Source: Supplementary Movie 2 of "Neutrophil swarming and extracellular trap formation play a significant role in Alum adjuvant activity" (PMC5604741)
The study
The authors inject the antigen ovalbumin (OVA), with or without Alum, into the ear pinna of mice and study the early reaction at the injection site and its relation to adjuvant activity, partly by intravital multiphoton microscopy of the intact ear of anaesthetised animals.

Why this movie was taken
It is the OVA/Alum condition, to be compared with a separate movie of OVA alone. The mouse is a LysM-eGFP reporter: myelomonocytic cells are green, neutrophils being the brightest and other myeloid cells dimmer. Injection was about 10 min before imaging. The paper does not state what the red and blue channels show in this movie; quantum dots in blood vessels and DNA dyes were used in the study, but their use here is not confirmed. Single panel. The printed clock runs from 0 to 15 min 33 s over 22 frames, about 44 s apart. Scale bar 50 µm.

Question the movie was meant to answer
After injection of OVA/Alum, how many GFP-positive cells are present in the ear tissue, where are they, and how do their number, position and movement change, if at all, during the recording?

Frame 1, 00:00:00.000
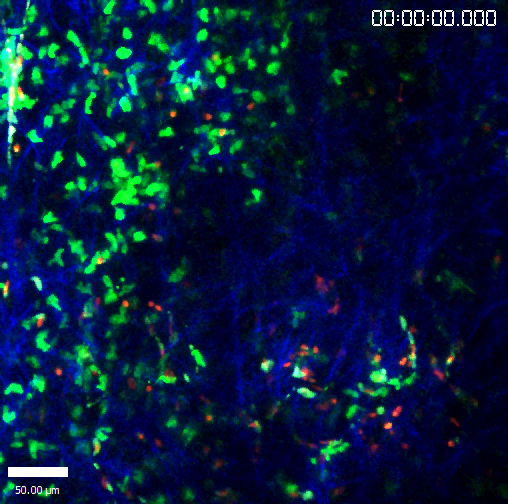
The ear dermis is a collagen-rich connective tissue threaded with small vessels and patrolled by resident myeloid cells; the fibrous meshwork here is probably that collagen, seen by second-harmonic signal. Neutrophils normally circulate in blood and are scarce in resting skin. Damage or irritant signals make vessel walls adhesive, and neutrophils then exit and crawl toward the source, where in many sterile injuries and infections they swarm, relaying attractants such as LTB4 to one another (PMC10777075). The experiment asks how this response unfolds around OVA/Alum, although the needle wound alone could also provoke it, hence the OVA-only comparison.

About 10 min after injection the tissue already looks inflamed. Well over a hundred LysM-eGFP cells are present, most about 10 µm across and bright enough to be neutrophils; dimmer ones may be monocytes, macrophages or deeper cells. They are concentrated on one side of the field. There they pack along a bright, forked shaft, whose branching suggests a small vessel or a track of injected material, and into a cluster about 50 µm wide. A smaller group forms an arc that may follow a vessel or hair follicle, while the dermis between is nearly empty. Many cells are elongated or bent, suggesting crawling, but one frame cannot show movement. The small, compact red-channel bodies could be dye-stained nuclei of damaged cells, though their identity is unconfirmed.

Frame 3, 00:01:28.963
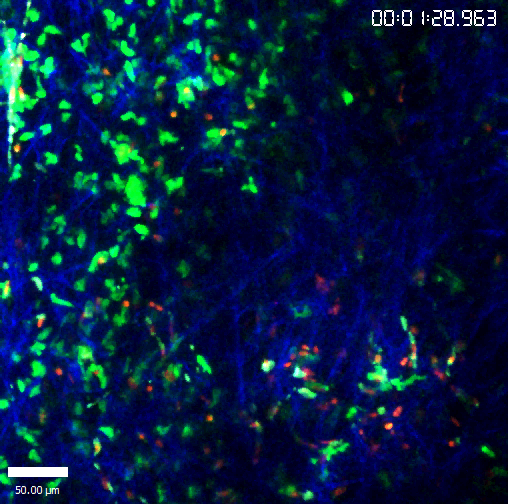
The neutrophil-like cells are actively crawling, which confirms what their bent shapes suggested. The red-channel bodies and fibres hold still, so tissue drift cannot explain the movement. One isolated cell at the edge of the crowded zone travels about 20 µm in 89 s (roughly 13 µm/min), changing from irregular to compact. Such speed and shape change fit amoeboid migration, probably driven by actin protrusion at the front and myosin contraction behind.

The packed cluster partly separates into two denser clumps with cells around them, so its members probably exchange places rather than form a fixed aggregate. Cells move in mixed directions and the GFP-positive area of the whole field barely changes. The crowd along the forked shaft is an early exception: it gains about 15% in area, so cells may already be collecting there. A bright cell appears near the far margin, having crawled in sideways or from another depth.

In the arc, several pale cells or structures barely move; they may be adherent cells or autofluorescent follicle material. The immobile red bodies fit dead-cell nuclei, but do not prove it.

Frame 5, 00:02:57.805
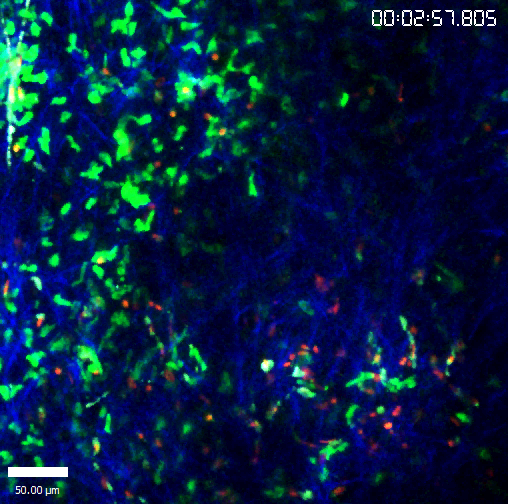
The neutrophil-like cells are now gathering along the forked shaft while the rest of the crowd keeps reorganising. The shaft's crowd gains about another 15% in area as cells fill the gaps beside it, and the field's GFP-positive area rises slightly, so local recruitment there is likely. Attractants such as LTB4, leakage from a vessel, or adhesion could each collect cells at that place.

The two clumps hold their places but change shape: the upper one rounds up and then stretches into a curved column, while the lower one stays dense and tilts. Local signals or adhesion may retain cells there, but neither clump steadily grows as a developing swarm would.

Outside the crowd, a bright cell at the far margin crawls steadily about 35 µm toward the arc (roughly 23 µm/min), suggesting directed migration. Other isolated cells mostly reshape in place, including one that draws out into a taper, so motility differs from cell to cell. The central dermis remains nearly empty.

GFP-positive cells stay pressed around several immobile red-channel bodies. They could be gathering at dying cells, but overlap in depth could look the same, and many such bodies attract no cluster.

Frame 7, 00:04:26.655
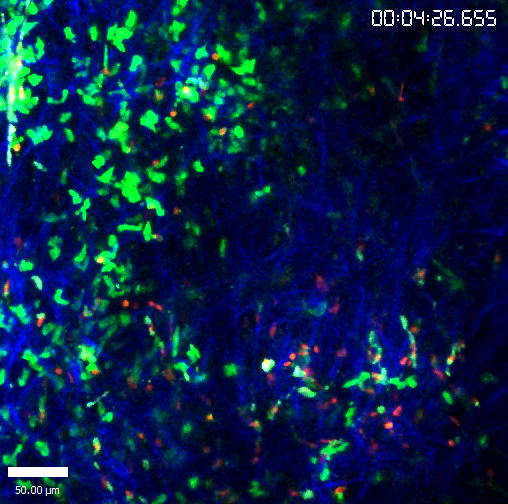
The neutrophil-like cells keep trading places while their gathering sites persist, and a new site starts to form. Farther up, near the middle of the crowd, separate cells come together into a loose, star-shaped group about 20 by 30 µm. Below it, a thin, straight GFP-positive process anchored at an immobile red-channel body lengthens from about 14 to 22 µm toward the group. It may be a cell stretched through a narrow space or a trailing membrane strand.

The lower clump stretches toward the dermis below, then a cell-sized part separates from that end; just beneath it, a V-shaped group resolves into an elongated cell and an upright one. The upper clump loses its hooked extension and becomes more compact. Neither clump clearly expands, though cells leaving could mask arrivals.

Outside the crowd, a cell beside the arc crawls about 20 µm (roughly 15 µm/min). The tapered cell at the crowd's edge rounds up, then stretches into two lobes, but advances only about 10 µm.

Other cells seem to be moving in depth: two faint ones in the sparse dermis sharpen and brighten while a bright one fades nearly in place. GFP content is unlikely to change this quickly, so these are not clear gains or losses for the tissue.

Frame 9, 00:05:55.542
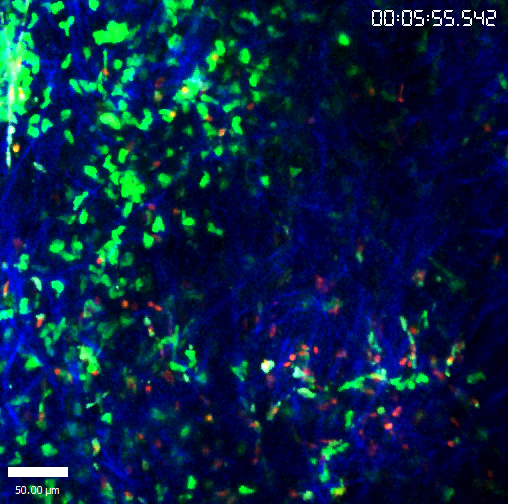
The neutrophil-like cells now favour some gathering sites over others, which fits local attraction or adhesion rather than random mixing. Farther up, the loose star-shaped group closes into a mass about 30 µm wide, just above the thin process that rises from a red-channel body. Cells also pack more densely around another immobile red-channel body, where the GFP-positive area grows by about a fifth. This softens the earlier case against swarming: small clusters may be forming, although overlap in depth could mimic them and one interval shows no sustained growth. The crowd along the bright shaft holds its size while its cells press closer together.

Neighbouring cells press against the upper flank of the lower clump, so it looks broader, while the upper clump flattens and thins. Below the lower clump, an elongated cell turns and joins the next group. A cell beside the arc probably crawls about 28 µm into its row (roughly 19 µm/min), so the arc also recruits locally.

A few faint cells in the sparse dermis and at the crowd's edge brighten, probably by changing depth. The GFP-positive area of the field rises slightly, so a few new cells may be entering view as others redistribute.

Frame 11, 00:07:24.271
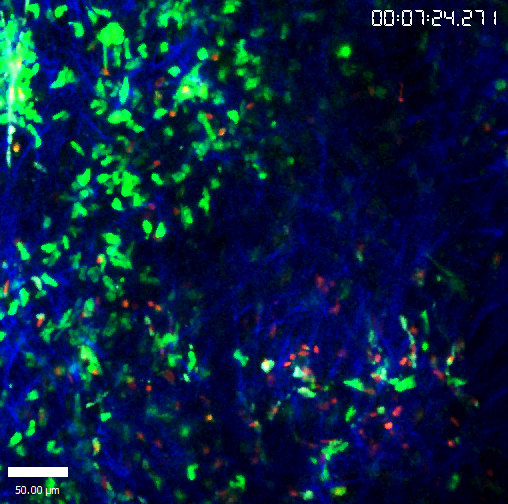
The neutrophil-like cells are now sorting between lasting and temporary gathering sites, so whatever holds them probably varies in strength from place to place. The lower clump loosens into separate cells with gaps between them, so its recent broadening was not the start of steady growth. The group beneath it also splits into two bodies.

Elsewhere gathering persists. The mass farther up tightens from about 34 to 22 µm wide, mostly compaction, and its underside now meets the thin process that rises from a red-channel body, with stretched cells hanging beside it. The mass may thus be linked to that body, though overlap in depth could give the same picture. Cells stay wrapped around the other immobile red-channel body, and two neighbours move in beside the bright shaft, whose crowd becomes broader. This keeps small-scale swarming possible at these sites, through LTB4 or cues from damaged tissue, though adhesion would also retain cells.

In the arc, stretched cells shorten into wedges, and a cell at its outer end crawls about 13 µm inward (roughly 9 µm/min). The central dermis stays sparse and the GFP-positive area shows no clear change over this interval.

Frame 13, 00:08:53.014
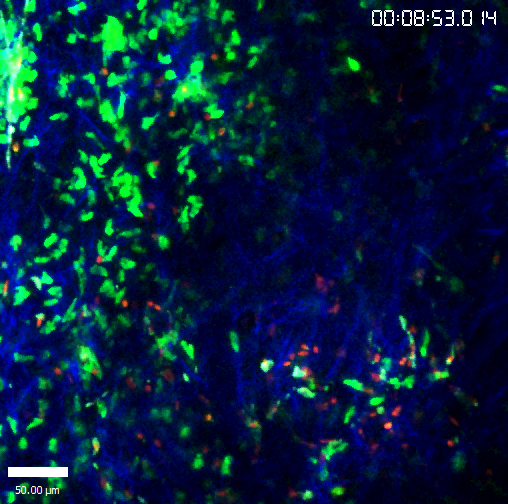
The neutrophil-like cells now build the mass farther up into a larger body. It lengthens from about 20 to 30 µm as stretched neighbours beneath it merge with its lower side, so earlier compaction is giving way to local recruitment. The thin process still joins it to the red-channel body below. LTB4 released by the gathered cells, damage cues or adhesion could each favour this growth.

The lower clump meanwhile regroups where it had just dispersed, so its loosening was a fluctuation and the site was not abandoned. Its cells draw together into a continuous column about 40 µm long. Of the two bodies beneath, one rounds up and shifts about 10 µm away, while the other is no longer distinct and may have joined the column or changed depth.

The other red-channel-body cluster persists, and a neighbour advances about 13 µm to press against it: recruitment, but of a single cell.

In the sparse dermis, a round bright cell elongates as it crawls about 13 µm at a steady pace (roughly 9 µm/min). A cell at the arc's outer end moves inward by a similar distance.

Several cells along the crowd's edge dim, probably by changing depth. The central dermis stays nearly empty.

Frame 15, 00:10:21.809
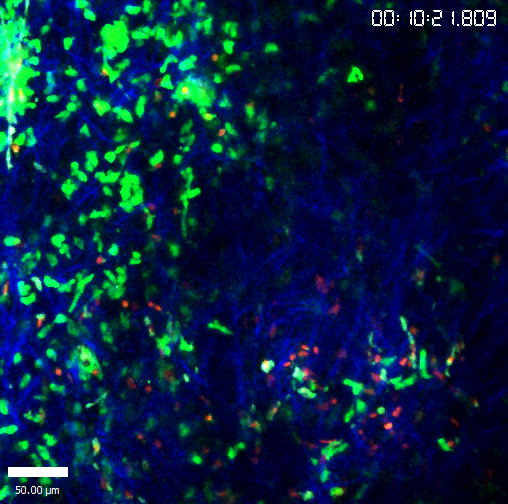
The neutrophil-like cells now line up at the edge of the crowd. Two small groups bordering the sparse dermis form a single file, then resolve into a slender body about 55 µm long, with a cell branching off and a thin tail about 30 µm long. They may be squeezing along a collagen track or narrow vessel, which would favour this shape; overlap of a stretched cell with others is possible too. The lower clump meanwhile shortens from 40 to about 30 µm and rounds up, so it compacts without clear recruitment.

The crowd along the bright shaft gains slightly, and a cell settles against the red-channel body beneath the large mass farther up. A lone cell between the crowd and the arc bends, turns and crawls about 17 µm toward the crowd (roughly 11 µm/min), while a cell at the arc moves a similar distance into its row. No single attractant seems to dominate.

Beyond the arc, a dim cell brightens, probably by changing depth, and curves around an immobile red-channel body. This supports local attraction to some of these bodies.

The field's GFP-positive area is now about a quarter above its starting value. More cells have therefore probably entered the imaged tissue, although depth changes and spreading could add to it.

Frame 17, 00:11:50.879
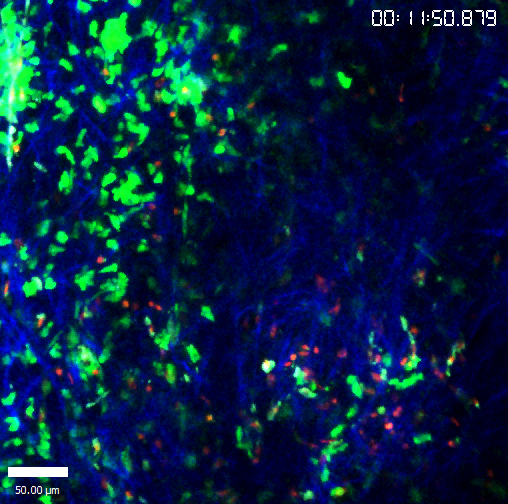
The neutrophil-like cells continue to gather at some sites while releasing from others, so contact with a red-channel body need not hold them. Beyond the arc, the cell curved around one such body leaves it and crawls about 20 µm (roughly 14 µm/min), which weakens my earlier reading of attraction there. In the crowd, by contrast, GFP-positive cells spread from one side of another red body to surround it, and neighbours press in, so this cluster enlarges. The large mass farther up also grows, to about 34 µm long. Only some bodies may emit a cue; adhesion to other neutrophils could also explain this.

The single file breaks up: its side-branch separates as a cell, moves about 10 µm into the sparse dermis, then stretches and dims. The thin tail stays put, so it is probably material or a cell in a narrow track, not a crawling cell's trailing end.

The lower clump spreads from about 20 to 30 µm wide and sends out an arm. The lone cell continues about 15 µm toward the crowd's edge. The field's GFP-positive area holds steady over this interval, so local growth here can be explained by redistribution.

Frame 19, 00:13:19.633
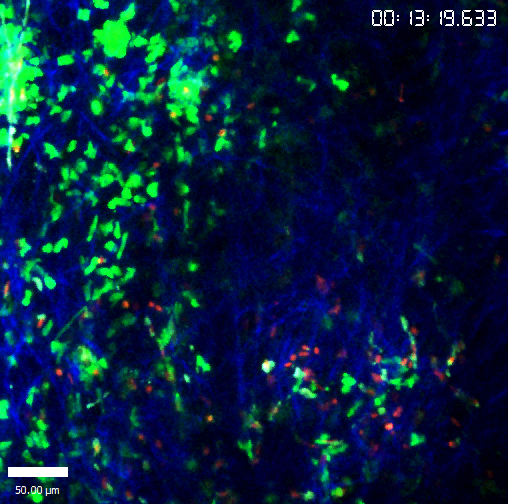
The neutrophil-like cells now separate two kinds of gathering site more clearly: some exchange members quickly, others hold and build. The lower clump opens gaps, then breaks into a loose ring of distinct cells, so its latest broadening again failed to become sustained growth. Meanwhile the mass farther up rounds into a rosette and widens from about 23 to 29 µm, and cells pack below the red-channel body they surround, extending that cluster to about 50 µm. This makes local swarming more plausible there, through LTB4 or damage cues, although adhesion or overlap in depth could look similar.

Below the dispersed clump, two slender cells about 20 µm long lie roughly parallel, probably guided by collagen or narrow spaces. The lone cell crawls another 14 µm toward the crowd, mostly in the first half. Arc cells mainly reshape, several becoming stubby or angular.

A faint cell at the edge of the sparse dermis brightens in place, probably by changing depth. Total number shows no clear rise, and the central dermis stays nearly empty.

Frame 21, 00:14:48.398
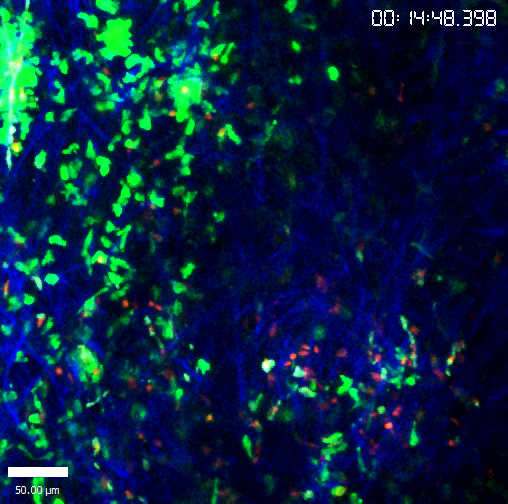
The neutrophil-like cells keep adding to one established site while two others only hold, so the sites no longer grow together. The crowd along the bright shaft gains about 10% in area as cells fill in around its lower part, which keeps local recruitment likely there. The rosette stays about 29 µm wide. At the red-channel-body cluster, the packed lower end narrows and a cell separates below, while a neighbour from the upper edge of the crowd crawls about 13 µm toward it and elongates. Arrival and departure may roughly balance at that cluster, whether LTB4 or adhesion holds the cells.

The lower clump's loose ring opens into a diagonal file about 35 µm long. Beneath the separate file at the crowd's edge, the thin tail shortens as its upper end thickens into a wedge, so it was more probably a cell stretched through a narrow space than inert material, unless another cell now overlaps it.

An isolated cell in the sparse dermis rounds up while moving only about 10 µm (roughly 7 µm/min). Arc cells mostly reshape in place, two becoming slender. The central dermis stays nearly empty.

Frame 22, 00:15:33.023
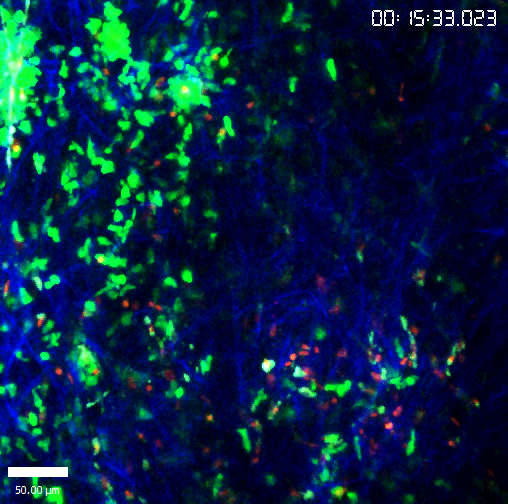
The neutrophil-like cells end the recording still exchanging places around lasting sites, so the crowd is a dynamic gathering. The rosette lengthens to nearly 50 µm as two bordering cells join it, which supports local recruitment there. The red-channel-body cluster instead loses its packed lower end and becomes rounder, with separate cells remaining beneath it. LTB4 could draw cells in, but adhesion or overlap in depth could look the same.

The lower clump's diagonal file persists while cells below it form a branched group, and a neighbouring slender cell shortens and thickens. The isolated cell in the sparse dermis stretches again to about 19 µm but barely advances, so reshaping need not mean migration.

Over 15.5 min the field's GFP-positive area has risen by roughly a third, mostly at the shaft, the rosette and the red-channel-body cluster, while the central dermis stays nearly empty. Many cells were in place before imaging began, but the gain suggests that more kept entering the imaged tissue; no cell is seen leaving a vessel. Whether Alum or the needle wound caused this requires the OVA-only comparison.

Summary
Neutrophils reach inflamed tissue from the blood, crawl by amoeboid motion and gather where local signals or adhesion hold them. About 10 min after injection, well over a hundred LysM-eGFP cells, mostly bright enough to be neutrophils, already occupied one side of the dermis, with a smaller group in an arc and almost none between.

Cells crawled in mixed directions, at about 7–23 µm/min for those estimated, and reshaped constantly. The packed lower clump loosened, regrouped and spread repeatedly, then opened into a file by 14:48.

Three other sites grew. The crowd along the forked bright shaft grew mainly in the first 3 min and again after 13 min, lengthening from about 65 to 110 µm. Separate cells joined into a solid mass by about 7:24 and a rosette nearly 50 µm long by 15:33. The cluster around one red-channel body widened from about 20 to 35 µm. Scattered cells between the sites dipped early and then recovered, so the sites did not simply empty their surroundings. This resembles local swarming fed by nearby and newly arriving cells. Elsewhere swarming depends on LTB4 relay between neutrophils (PMC10777075), but LTB4, adhesion and cell death were not tested here.

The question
This movie answers most of it. At 0:00 about 140 separable GFP-positive bodies can be picked out, and the paper's own tracking of this recording marks about 235 cells, because packed cells overlap in the image. Most lie in the crowded region, with a smaller group in the arc and few in the central dermis. GFP-positive area rises by about a third by 15:33 while static structures keep their brightness, so more cells probably entered the imaged tissue. The count of separate bodies hardly changes because arrivals merge into clusters; spreading and depth changes may add to the area. Position changes: three sites grow while the original lower clump disperses. Movement stays active throughout, without one common direction or clear overall slowing.

In the paper's OVA-only movie, a field of similar size shows about 25–30 GFP-positive bodies or clusters and no rise over 10 min. This supports a larger, still-growing response with Alum, but these are single movies whose depth, display settings and time after injection may differ.

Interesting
1. Three clusters grow while an earlier, equally crowded clump dissolves. Gathering sites may compete for the same neutrophils, with stronger attractant sources winning. A closer view of apparently the same place, probably later, shows the shaft cluster still enlarging while the rosette opens up, so growth at a site can reverse. I am fairly sure of the growth, unsure of the cause. Tracking cells in 3D and blocking the LTB4 receptor BLT1 would test this.

2. Two growing sites are associated with red-channel bodies: one surrounds such a body, and the rosette is joined to another by a thin GFP-positive process from about 7 min until about 12 min. Many others, including most near the arc, attract no comparable crowd. Only some may be freshly damaged cells, or the association may be chance. Confidence is low to moderate. Identifying the bodies with a verified death dye, labelling Alum, and making single-cell laser lesions would help.

3. The largest crowd follows a forked shaft, while the central dermis stays nearly empty beside a sharp crowd edge where cells form files. The shaft may be a small vessel that supplies cells, or a track of injected Alum that attracts them; alum injected into human skin explants also draws neutrophils from small vessels near its deposits (PMC7589265). The pattern is clear, the explanation speculative. Labelling vessels and Alum while imaging over a larger depth and for longer would separate these.

